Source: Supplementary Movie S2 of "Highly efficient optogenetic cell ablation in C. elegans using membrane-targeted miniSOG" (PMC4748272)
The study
The authors work with miniSOG, a genetically encoded protein that generates reactive oxygen species under blue light, as a tool for disrupting chosen cells in living C. elegans. They compare versions sent to different places in the cell and expressed in different tissues.

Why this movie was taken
It tests one version in the adult epidermis. The worms carry Pcol-19-mito-miniSOG: the col-19 promoter drives miniSOG in the adult epidermis, fused to a TOMM-20 fragment that targets it to the outer mitochondrial membrane. Freely behaving adults are filmed on an agar plate in transmitted light, in greyscale; no fluorescent marker is shown. Left panel: before illumination. Right panel: after 10 min of blue light (460 nm LED, about 2 mW/mm², pulsed at 2 Hz), filmed immediately afterwards. It is not stated whether the two panels show the same individuals. Each panel has a clock running from 00:00 to 01:00, given as minutes (apparently min:s, about 1 s per frame). No scale bar.

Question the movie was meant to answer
How do the posture and movement of these worms compare before and after blue light?

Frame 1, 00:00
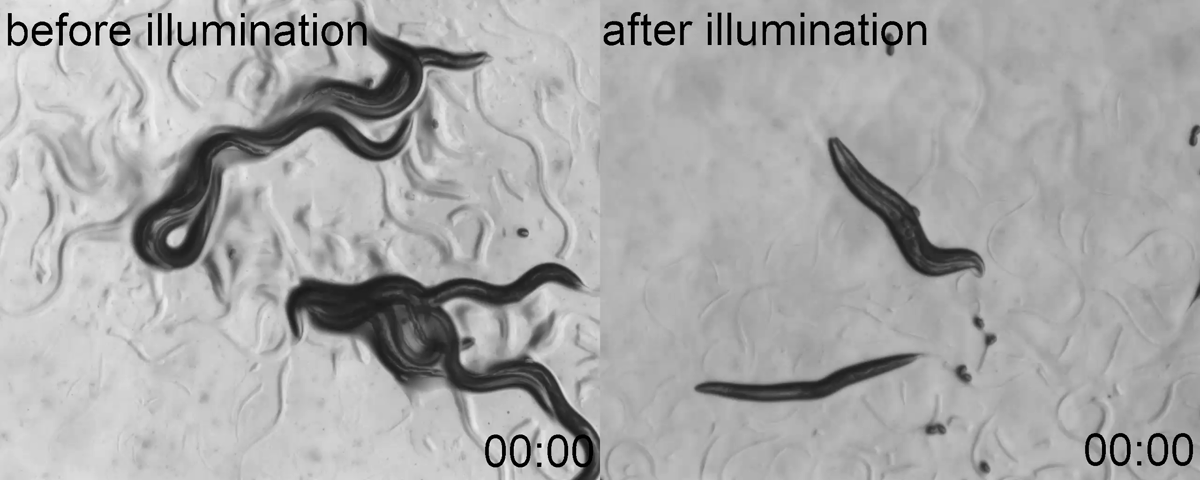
An adult *C. elegans* crawls by passing dorsoventral bends along its body: motor neurons excite body-wall muscle on one side while GABA neurons relax the other, working against a pressurised body and elastic cuticle. The epidermis, mostly the hyp7 syncytium, neither contracts nor carries the motor rhythm. It secretes the cuticle, carries muscle force to it through hemidesmosome-based fibrous organelles (PMC4351089), and helps maintain the fluid balance behind body pressure. Here miniSOG sits on epidermal mitochondria, so blue light should generate reactive oxygen species there; the test is whether damaging this supporting tissue compromises movement.

Before light, the adults hold deep bends, one folded almost into a hairpin, and several lie against or across each other. Winding tracks in the surface record earlier crawling, so the neuromuscular system appears to be working with the transgene present.

After light, the worms are much straighter. The thick upper body is about 1.6 times as wide as the worm below it and has two guts running along it, so it is two adults lying flank to flank, both curved near the tail. The single worm is nearly rod-like. Small dark bodies nearby are probably eggs. The lost bends could reflect slack muscle, sustained contraction on both sides, altered body pressure or failed force transmission from muscle to cuticle. A single frame cannot show paralysis, since a live worm can pause, and light or heat alone might contribute; no illuminated control without miniSOG is shown.

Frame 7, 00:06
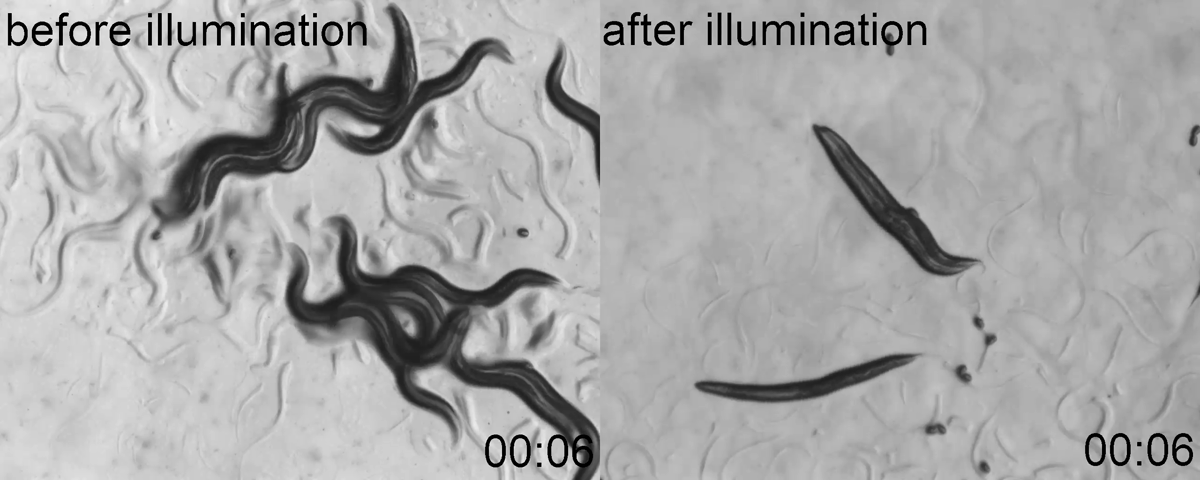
Before light, the body-wall muscles keep generating and passing on bends within seconds. The hairpin opens by about 00:03 as one body end pushes outward, and that end then draws back by 00:06, so the worm changes direction of travel. Meanwhile, ends in the lower group sweep sideways and another adult crawls in at the edge. This needs alternating dorsal and ventral contraction, and a cuticle firm enough to turn it into thrust.

After light, the two flank-to-flank worms still crawl weakly. Their bends slip tailward along both bodies in register, from about 70% to 84% of body length, while the heads advance by about 8% of a body length. The bends stay almost in place on the agar, as in normal crawling, but no new ones form behind the heads, so the front halves straighten. One worm may drive and drag the other. In the single worm, a shallow midbody bend moves a little toward the tail and fades, with both ends nearly fixed. This argues against rigid, complete paralysis. Six seconds cannot show whether the epidermal damage acts through muscle attachment, body pressure or signals to nerve and muscle.

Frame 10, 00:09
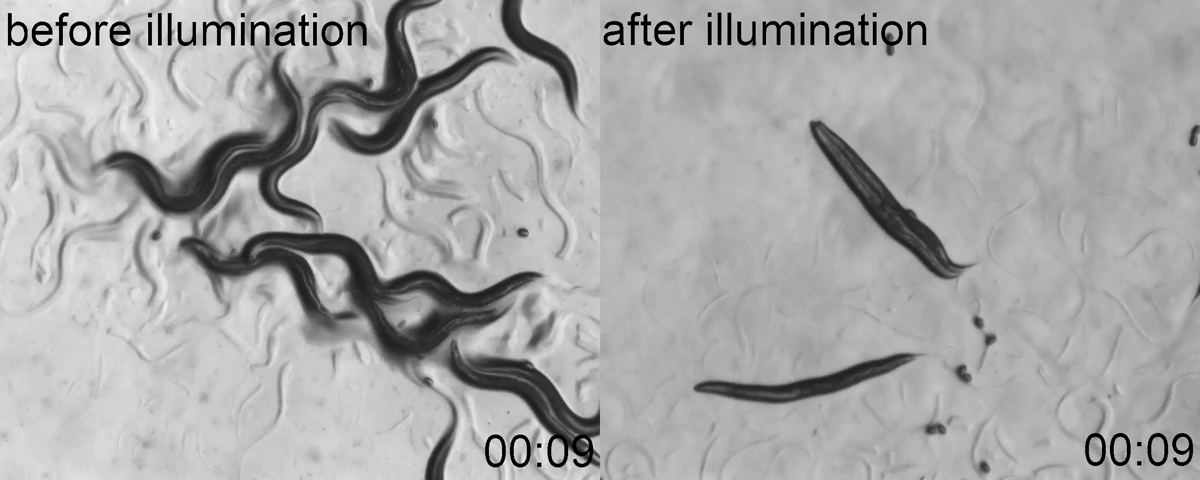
Before light, the motor circuit sustains full forward crawling. The neurons pass each bend from head toward tail about as fast as the worm advances, so the bends stay nearly fixed on the agar while the body slides through them. In the lower group, one worm's tapering tail slips into a trough its midbody occupied moments earlier. Another worm runs out of the group and by 00:09 shows only its trailing end, and the adult at the edge has crawled on. Low slip means muscle force is reaching the cuticle and gripping the surface.

After light, the paired worms finish passing their last bends off the tail, and the heads gain only about 2% of a body length. The hind bend reaches the tail tips and the one ahead of it weakens as it follows, so both bodies end up almost straight. The waves therefore still travel, but slowly and without renewal from the head, and thrust fades with them. The single worm hardly changes. What is missing is the head's supply of large new bends, whether the fault lies in muscle drive or force transmission.

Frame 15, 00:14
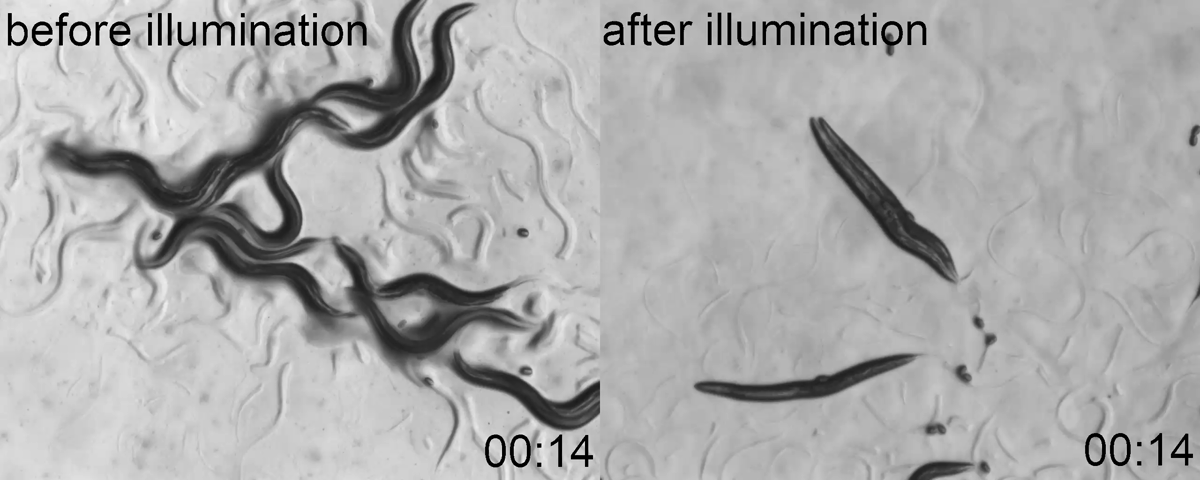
Before light, the motor circuit keeps steering as well as propelling. In the upper group, one worm pushes its leading end outward, curls it at 00:11-00:12, straightens it by 00:13, then draws back slightly. Another hooks its end round and extends alongside a neighbour. Meanwhile, a worm in the middle threads between the bodies and makes a new deep bend, so muscle on either side can still shorten and relax within about a second.

After light, the single worm almost certainly lays an egg: between 00:10 and 00:11 a small oval body appears at its midbody, where the vulva lies, and then stays put. Its vulval muscles can evidently still contract. In other work, egg release also needs high internal pressure (PMC12633729), so this worm has probably not lost all of its own. Another animal's thin tail enters at the lower edge from about 00:10 and pushes inward, so this edge worm is backing up and can still crawl. The pair stops advancing and lies nearly straight apart from a slight hind flexure. Locomotion is therefore hit harder than egg release here, and unequally among animals.

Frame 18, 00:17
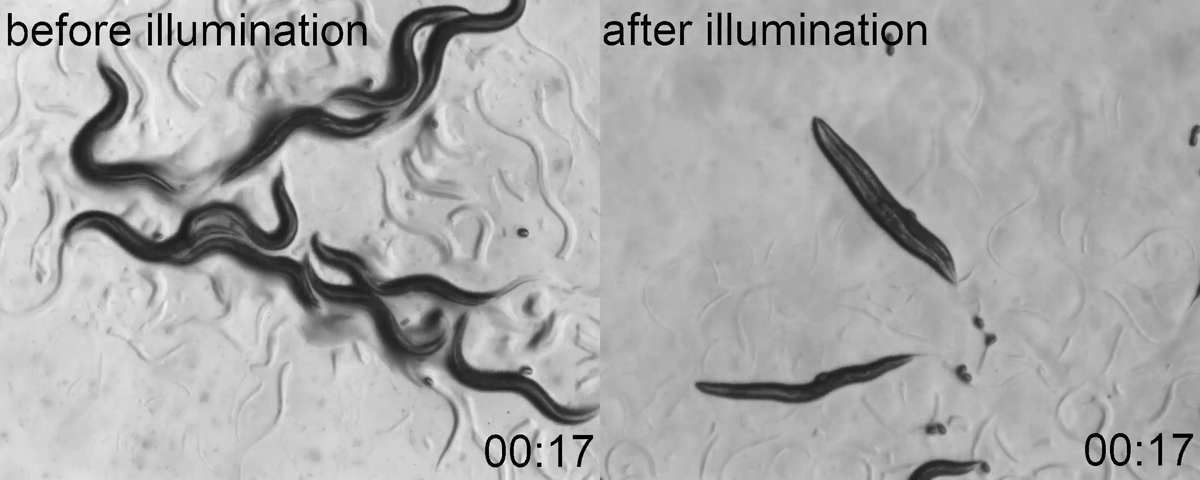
Before light, the motor circuit completes a steered escape from the group. The leading end of the left-hand worm curls into a hook at 00:15, then extends along a new heading by 00:17. Its body feeds through that bend, and its thin, trailing tail pulls free of its neighbours. The worm below it also pushes outward, while a lower-group worm coils one end at 00:16 and reopens it within about a second. One U-bent adult barely shifts, so stillness over a few seconds need not mean impairment.

After light, muscle still produces small local bends. The single worm, previously a shallow arc, bends just ahead of its egg at 00:17, with its tail end drawn in slightly. Returning to a bend argues against simple elastic straightening and favours active contraction, although a changing balance of muscle tone is possible. The pair keeps a slight hind flexure that drifts toward the tails without moving the heads. The edge worm's backward advance has nearly stalled, so its earlier movement does not establish sustained crawling.

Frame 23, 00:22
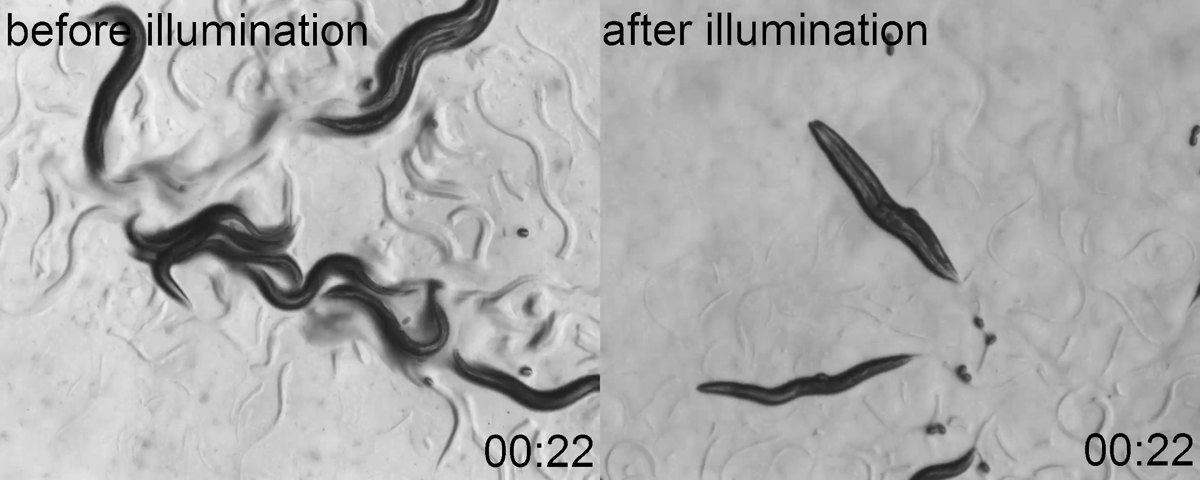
Before light, the motor circuit switches direction as well as steering. The left-hand lower worm pushes its leading end outward until about 00:20, then withdraws within two seconds, leaving its empty groove on the agar. In other work, A-class motor neurons drive backward locomotion, with a separate oscillator for forward crawling (PMC5780044). The adult that had held a U-bend now slides out of it, probably extending its other end below the group, so its stillness was a pause. The escaping worm's tail follows the bend its forebody made.

After light, the single worm passes its new bend slowly toward the head, from midbody to about a third of the way back by 00:22, deepening it slightly while both ends stay nearly in place. Head-directed bends are the reversal pattern, so this is a weak, slow backward wave rather than a twitch. The pair forms shallow new bends near midbody without moving its heads. The edge worm straightens its hind end and swings the tail upward by 00:22, so its stall was not paralysis. Neuromuscular drive therefore survives in part, but whether weak drive or poor force transfer limits crawling remains unresolved.

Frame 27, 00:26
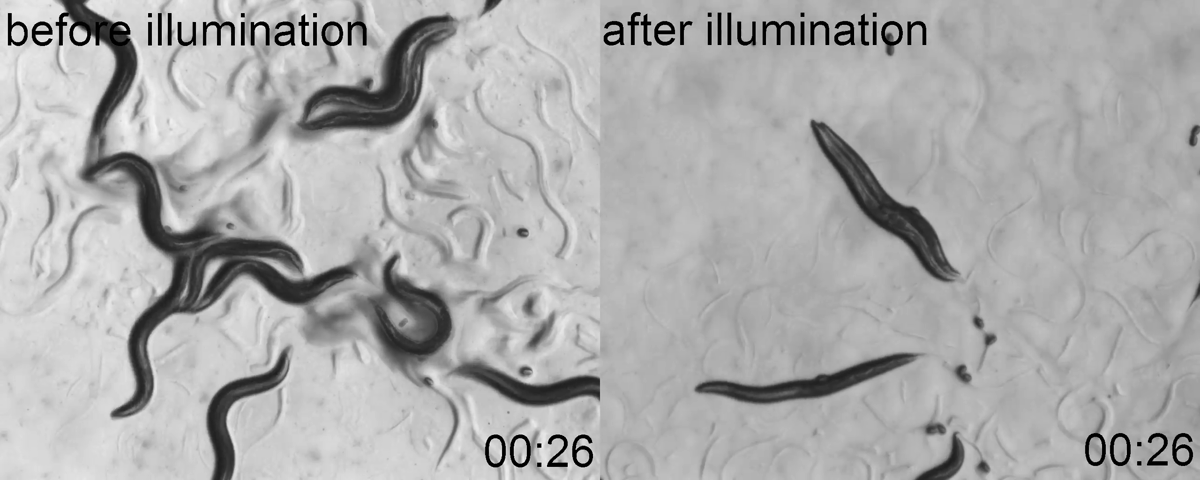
Before light, the motor circuit and body wall keep launching full waves in several animals at once, and the tangle loosens. One adult snakes out of the lower side of the group, adding a fresh bend behind its leading end almost every second. Another runs out on the opposite side. A middle worm slides through its own bends, which stay nearly fixed on the agar while one end extends and the other withdraws from its neighbour. That neighbour curls into a deep, omega-like bend, so one side of its muscle can shorten strongly. A newcomer enters, hooks its end one way and re-aims it within about a second.

After light, the single worm's head-directed bend reaches the front third and fades there, having moved only about 2-3% of body length per second and yielded almost no travel. The pair's midbody bend deepens slightly and its heads slip back by about 1%. The edge worm swings its tail into a steep hook by about 00:24-00:25 and then holds it, so strong bending is still possible in that region. Muscle force is therefore not lost uniformly; waves that are shallow, slow and poorly gripped by the agar explain the lost progress as well.

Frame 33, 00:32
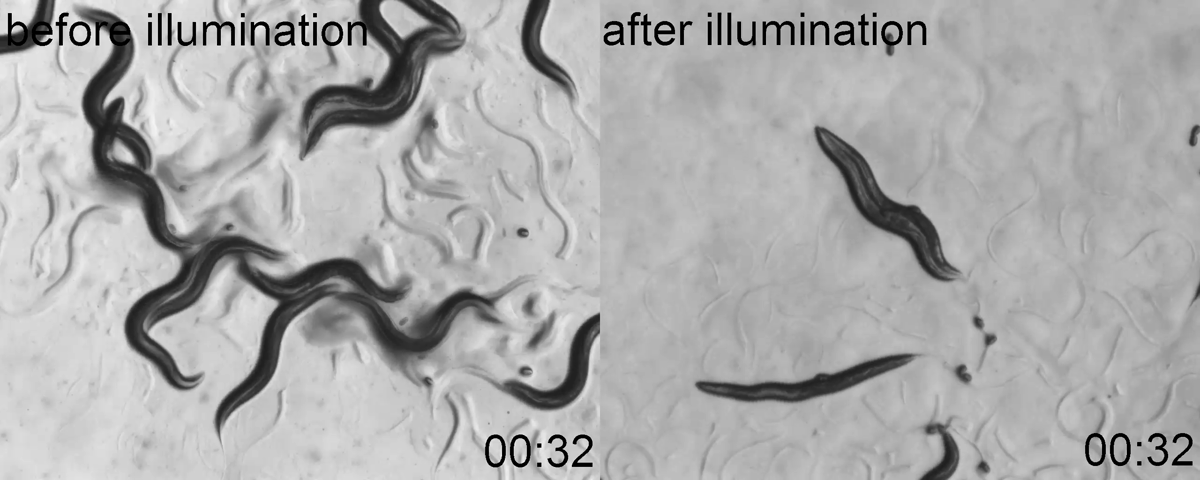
Before light, the motor circuit runs a reversal, a turn and renewed forward movement in quick succession. The lower-left worm withdraws its outward end by about 00:28 while its body shifts back into the group, hooks that end sharply at 00:29, then extends it along a new heading. The newcomer's leading end makes a tight turn at 00:27, straightens, and by 00:29 reaches its neighbours and slides alongside them. The omega-like bend opens from about 00:30, so its muscle can release as well as contract strongly, although overlapping bodies obscure which end emerges.

After light, the paired worms bend visibly more from about 00:27, forming an S along both bodies while the heads draw back by about 3% of a body length. The bends shift slightly toward the heads, which fits a feeble attempt at reversal, though bending alone also shortens the span. The two bodies keep the same shape, so contact may impose one animal's bends on the other. The edge worm's tail sweeps round at about 00:29 until its tip touches two egg-like bodies, then stays there. The single worm lies in a shallow arc. Posture is adjustable, but it yields no useful travel here.

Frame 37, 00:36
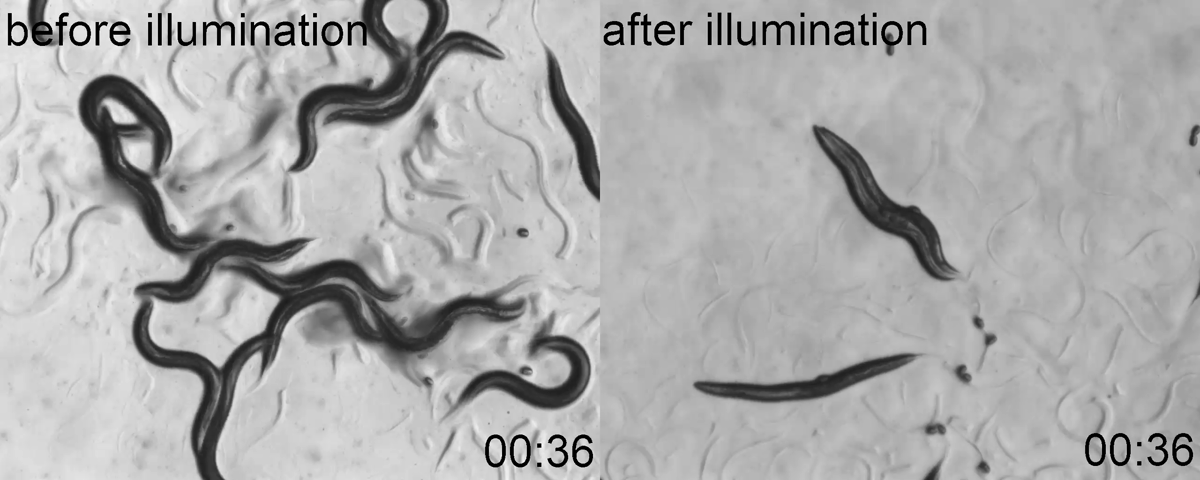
Before light, the motor circuit turns a steering bend into sustained travel. The lower-left worm's hook opens by 00:34 and its leading end runs outward, its body following through the same curve. By 00:36 its trailing end has pulled clear of a neighbour it had overlapped. A newcomer entering from 00:33 meets it head-on, bends alongside and slides past, so both animals adjust their waves to contact, probably through touch input. Another worm draws its hind body round into a deep hook.

After light, the edge worm switches from holding still to crawling: from 00:33 its tail is drawn off the egg-like bodies and almost out of view by 00:36, by roughly 15% of a body length. The tail leaves last, so the hidden head is leading and this is forward travel. It is far faster than anything in the other animals, though slow beside the worms before light. The pair holds its S and the single worm its shallow arc, with barely any displacement. Impairment therefore differs between animals, without revealing whether weak drive or poor force transfer causes it.

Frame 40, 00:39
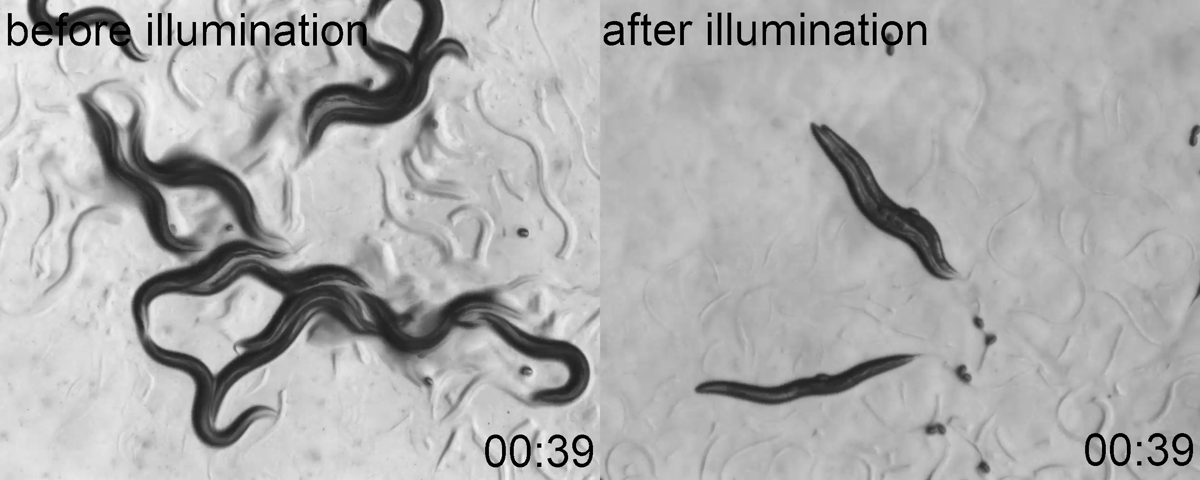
Before light, the motor circuit drives fast forward crawling: the upper-left worm's leading end leaves a tight loop, curls at 00:38 and reaches the middle group by 00:39, more than half a body length in about three seconds. Its hind body feeds round the same curve, leaving an empty groove, so muscle force still grips the agar. The loop now resolves into two worms, one lying inside the other's turn. The lower-right worm feeds through its hook toward the group, while at the bottom an end draws back into view and curls within a second, probably during a reversal.

After light, the edge worm's tail tip leaves view by about 00:38, completing its forward exit. The pair begins to creep headfirst again: its S slides slightly tailward and flattens while the heads advance by about 1% of a body length. The single worm becomes a little more sinuous toward its head. Waves therefore persist in the pair, but they are so slow that travel is hard to see over three seconds. This still does not separate weak drive from poor force transfer.

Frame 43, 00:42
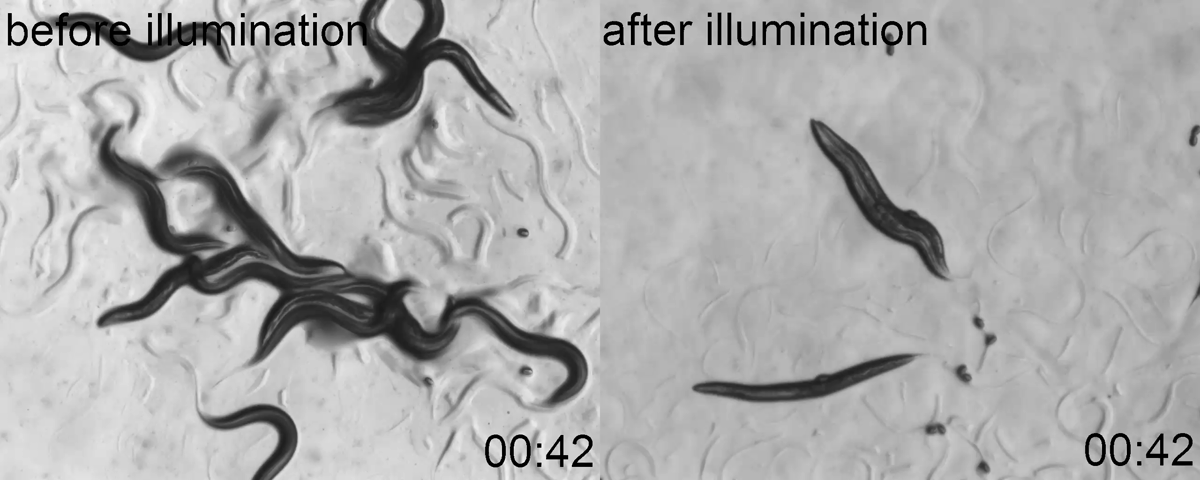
Before light, the motor circuit drives a clean forward exit from the group. The bottom worm, which had drawn back and curled by 00:39, now leads with that end. This supports a reversal followed by a turn and renewed forward travel. Its body feeds through the same S-bend until, by 00:42, its thin tail enters the curve its midbody occupied two seconds earlier, a speed of roughly a quarter of a body length per second. The apparent long loop beside it separates at 00:40 into this tail and another worm's end, which hooks and then straightens onto its own heading. The upper-left worm bends its leading end sharply at 00:40, then slides along its neighbours, probably steering by touch. In the upper-right group, an end uncurls and extends outward.

After light, the pair keeps creeping headfirst, gaining about 2% of a body length in three seconds as its S slides slowly tailward. That is tens of times slower than the exiting worm before light. The single worm loses the slight sinuosity it had gained and straightens with almost no displacement, which could be passive. Thrust is therefore feeble in the pair and negligible in the single worm.

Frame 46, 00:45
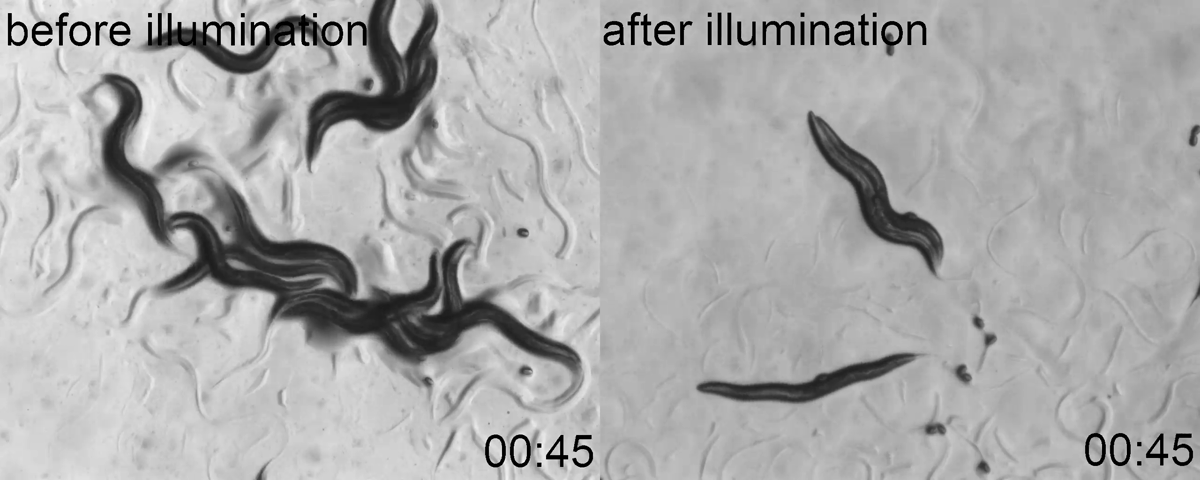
Before light, the motor circuit keeps coupling local bends to whole-body travel. The bottom worm completes its forward exit, its tail last in view at 00:44. The left-hand upper worm hooks its outward end and draws its other end out of the group, while its neighbour slides the opposite way, its tail vacating a groove. An end emerges between them from 00:43 and arches over within two seconds. In the upper-right group, an extended end withdraws by 00:44 as a pointed end emerges opposite; overlap hides whether one animal is reversing or two are sliding past each other.

After light, muscle drives fresh bends in the pair. The existing bends deepen by more than half, a new one forms behind the heads, and the whole pattern moves tailward as the heads advance by about 3% of a body length. A bend that starts in front and then travels is true forward undulation, not recoil, though both bodies share it and one may be leading. The single worm abruptly makes a small S at 00:43, with the main bend at midbody beside its egg, and by 00:45 this weakens as it shifts slightly toward the head.

